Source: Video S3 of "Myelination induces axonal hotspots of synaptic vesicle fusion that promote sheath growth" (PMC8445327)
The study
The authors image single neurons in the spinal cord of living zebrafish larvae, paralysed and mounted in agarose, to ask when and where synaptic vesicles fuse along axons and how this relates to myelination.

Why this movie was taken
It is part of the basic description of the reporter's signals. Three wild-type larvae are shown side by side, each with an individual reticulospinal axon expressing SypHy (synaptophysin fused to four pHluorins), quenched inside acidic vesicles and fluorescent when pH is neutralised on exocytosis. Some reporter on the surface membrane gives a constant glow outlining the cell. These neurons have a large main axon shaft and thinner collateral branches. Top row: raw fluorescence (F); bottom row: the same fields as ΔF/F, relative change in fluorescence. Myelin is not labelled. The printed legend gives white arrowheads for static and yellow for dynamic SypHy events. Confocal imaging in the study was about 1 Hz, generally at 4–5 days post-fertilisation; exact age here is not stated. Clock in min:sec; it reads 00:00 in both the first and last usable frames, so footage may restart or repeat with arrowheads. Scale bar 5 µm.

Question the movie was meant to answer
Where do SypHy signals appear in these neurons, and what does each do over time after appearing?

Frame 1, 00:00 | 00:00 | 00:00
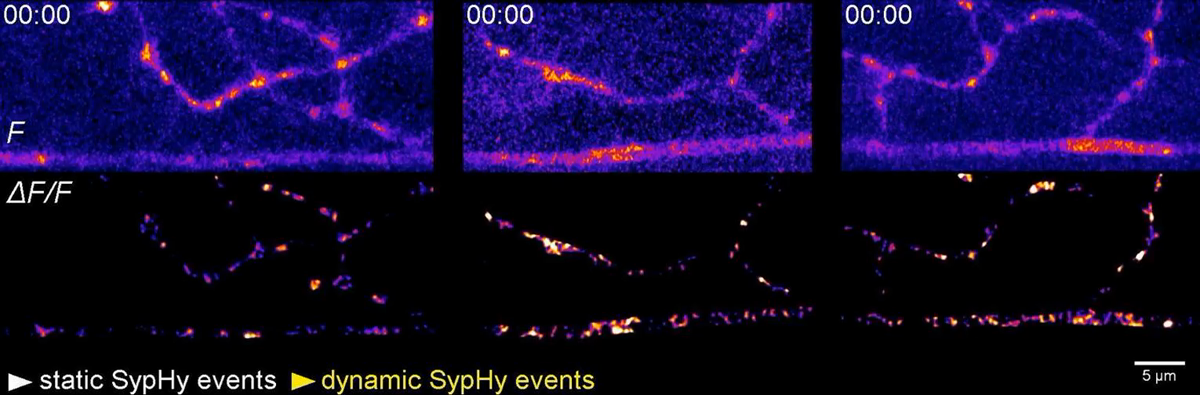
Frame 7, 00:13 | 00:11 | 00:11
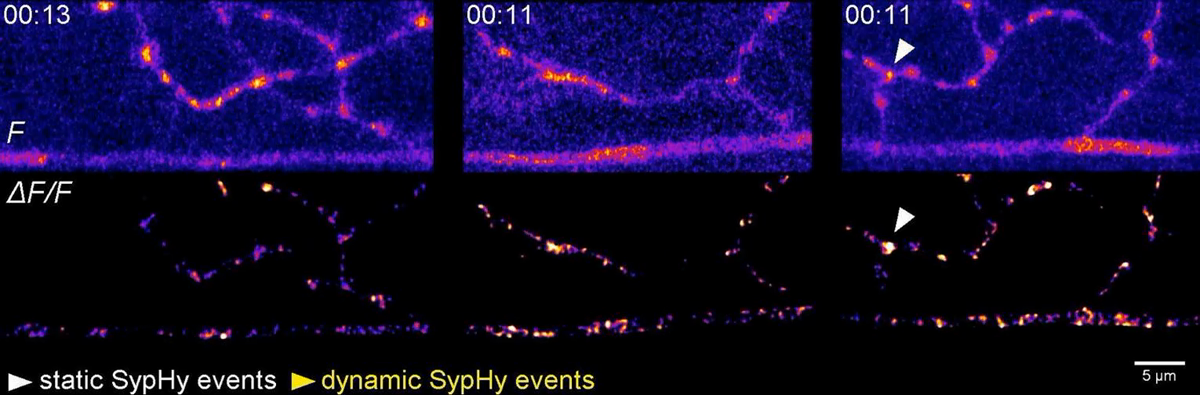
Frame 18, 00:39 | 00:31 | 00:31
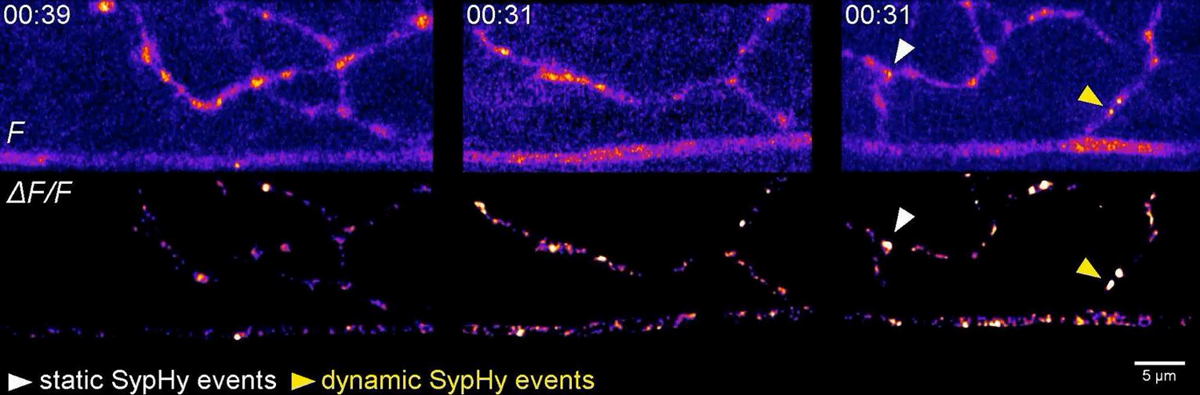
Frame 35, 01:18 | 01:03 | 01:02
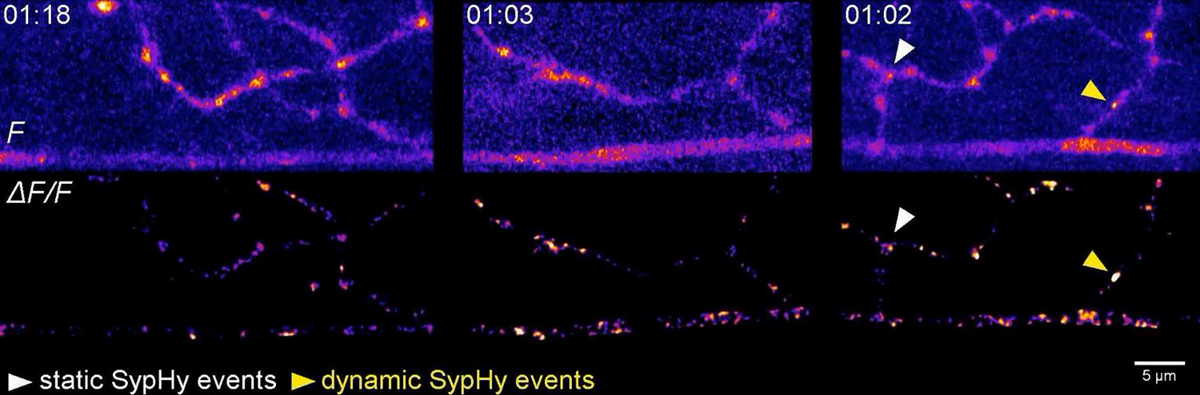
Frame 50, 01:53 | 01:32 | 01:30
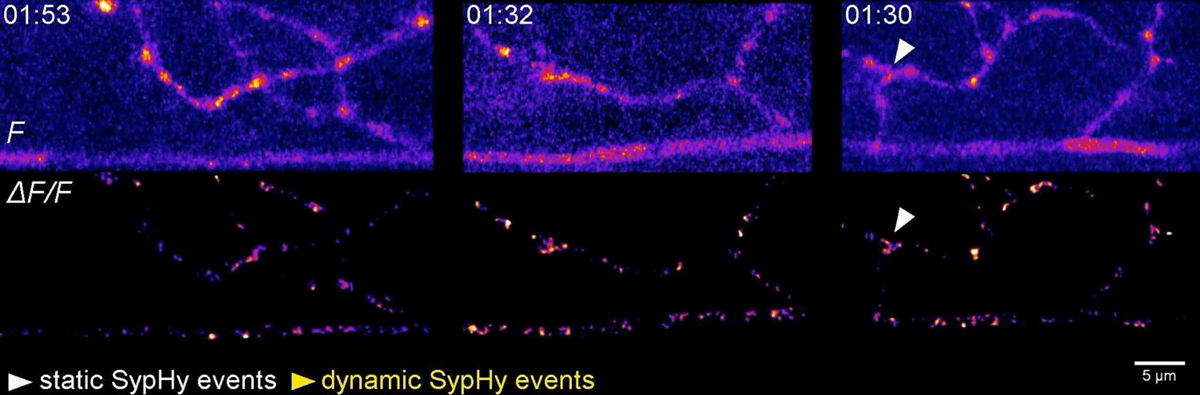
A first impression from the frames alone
Static shaft exposures cluster at the edges of the reporter-rich stretch. In the middle neuron the final map places static labels at the two ends of a bright shaft stretch roughly 5-7 µm long. Two lie about 1-1.5 µm apart at or just outside one end and one lies at the other end. In the right neuron both static shaft labels sit at the far end of its stretch, and the junction end also rises in ΔF/F at 04:39-05:25. The interior keeps its glow with fewer compact spots. A boundary on the shaft may organise both surface-protein confinement and vesicle fusion. One guess is the edge of a myelin sheath or a gap between sheaths; a local cytoskeletal barrier is another. Myelin is unlabelled, so this is untested here.

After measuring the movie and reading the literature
Vesicle release clusters beside probable myelin sheath ends
In one axon clearly, and in a second only suggestively, lasting flashes of vesicle release gather at the ends of a bright axon stretch; the ends are very probably where myelin sheaths begin, a result the paper itself reports and measures.

Two limits first. Myelin is unlabelled in this movie, so whether its edges are sheath ends cannot be tested here. And edge clustering beats chance in only one of the two axons with a bright stretch.

Reticulospinal axons release vesicles along the main shaft as well as at collateral terminals. The first reader saw lasting shaft spots gather at the ends of a bright stretch and guessed that a myelin boundary lies there. Kymographs confirm two stretches, 5.7 µm (middle) and 10.3 µm (right), with edges that stay put through bleaching. In the right axon spots sit at 31.5-32.4 µm beside the 32.4 µm edge in two separate periods, and the junction end brightens while mid-stretch barely changes. There, 6 of 10 events fall within 1.5 µm of an edge, against 1.7 expected (p=0.003); this holds for windows of 0.5-2.5 µm but not at 3 µm (p=0.09), the paper's own heminode width. The middle axon gives 5 of 14 against 2.5 (p=0.09) and passes only at 0.5 µm. Its left-end spots lie outside the glow, and both interiors show some spots.

Other movies support the myelin reading. In Video S4, where tdTomato-cntn1a marks unmyelinated membrane, SypHy glow steps match 4 of 4 sheath ends within 0.3 µm, and 4 of 11 static shaft labels lie within 1.5 µm (1.1 expected, p=0.02). In Video S5, the steepest glow step is 1.11 log units in the wild-type axon and 0.31 in the myrf mutant axon. That is one axon of each.

This is the paper's own result. Text and Fig. 4 report heminodal hotspots tested in 58 axons. Fig. 2's legend explains the glow edge, Fig. 3 shows fewer shaft events without myelin, and Fig. S2 shows most sheaths favour one heminode, which fits the one-sided right axon. The first reader found it again without the label.

I also asked whether edge spots are travelling carriers that halt at the boundary, since some middle-axon spots follow a moving trace. A matched score did not favour this: 3 of 12 edge events and 2 of 13 non-edge events have an unusually strong inbound trace. The idea is not excluded, but nothing here makes edges special for it, so it stands at 0.06. Pausing at mature peripheral nodes is known for other organelles, and a review proposes capture at nodal hotspots. The cause of release near sheath ends is untested here.

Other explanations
1. Chance placement plus visual selection. For: middle axon not significant at six of seven windows; right axon not significant at 3 µm, the paper's own heminode window. Against: right axon at 0.5-2.5 µm, mmc5, and the paper's 58 axons. About 0.07 for the right axon, 0.3 for the middle.

2. Arrested moving vesicles. For: inbound-trace score at or above the 95th percentile of random times at the same place in 3 of 12 edge events. Against: 2 of 13 non-edge events also pass, 0 of 3 right-axon edge events do, and two of the picked examples score at the 44th-45th percentile. Most control axonal events are static, and fusion is blocked by BoNT-B. About 0.1 as a contributor to some spots.

3. Cytoskeletal barrier without myelin. For: no myelin label here. Against: glow steps match sheath ends in mmc5, and steep steps are missing in one mutant axon. About 0.05.

4. Imaging artefact. Spots are in raw F, start and end at different times and hold position through bleaching. Frame 401's ΔF/F row IS inflated by bleaching, because ΔF/F uses the all-time average. About 0.03.

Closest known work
PMC8445327 (source; opened): same reporter, neurons and result, with a myelin reporter and 58 axons. What is left as new: nothing beyond seeing it without the label.
PMC11427734 (opened at passages): review restating hotspots next to sheaths and suggesting nodal machinery may capture, dock and fuse neurotransmitter vesicles.
PMC6739339 (opened at passages): zebrafish; Syp-eGFP puncta and exocytosis at ensheathment sites, PSD95 often at sheath ends. Differs in placing vesicles under sheaths from static snapshots.
PMC11544082 (opened at passages): mouse sciatic nerve; signalling endosomes and mitochondria slow, pause and accumulate at nodes. Different cargo, mature PNS.
PMC4906267 (abstract only, not opened): vesicle release affects myelination in a neuron-type-specific way.

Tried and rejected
Arrival-and-halt at edges: 3 of 12 edge against 2 of 13 non-edge events, so not retained. My first impression that the mmc5 spots near 46 and 80 µm follow arrivals scored at the 44th and 45th percentiles, and is withdrawn. Label positions from frame 401: arrowheads offset. Frame 401 ΔF/F as an event map: a repeated time-zero frame inflated by bleaching. A duration threshold of >=15 frames left 1 and 3 events. Unmerged detections (middle p=0.047, right p=0.0008) split single spots, so merged counts are used. The first mmc6 step measurement followed text overlay instead of the axon and was discarded; the retraced one is a check. Inferno-type colour maps fitted worse than Fire, whose fit was still imperfect.

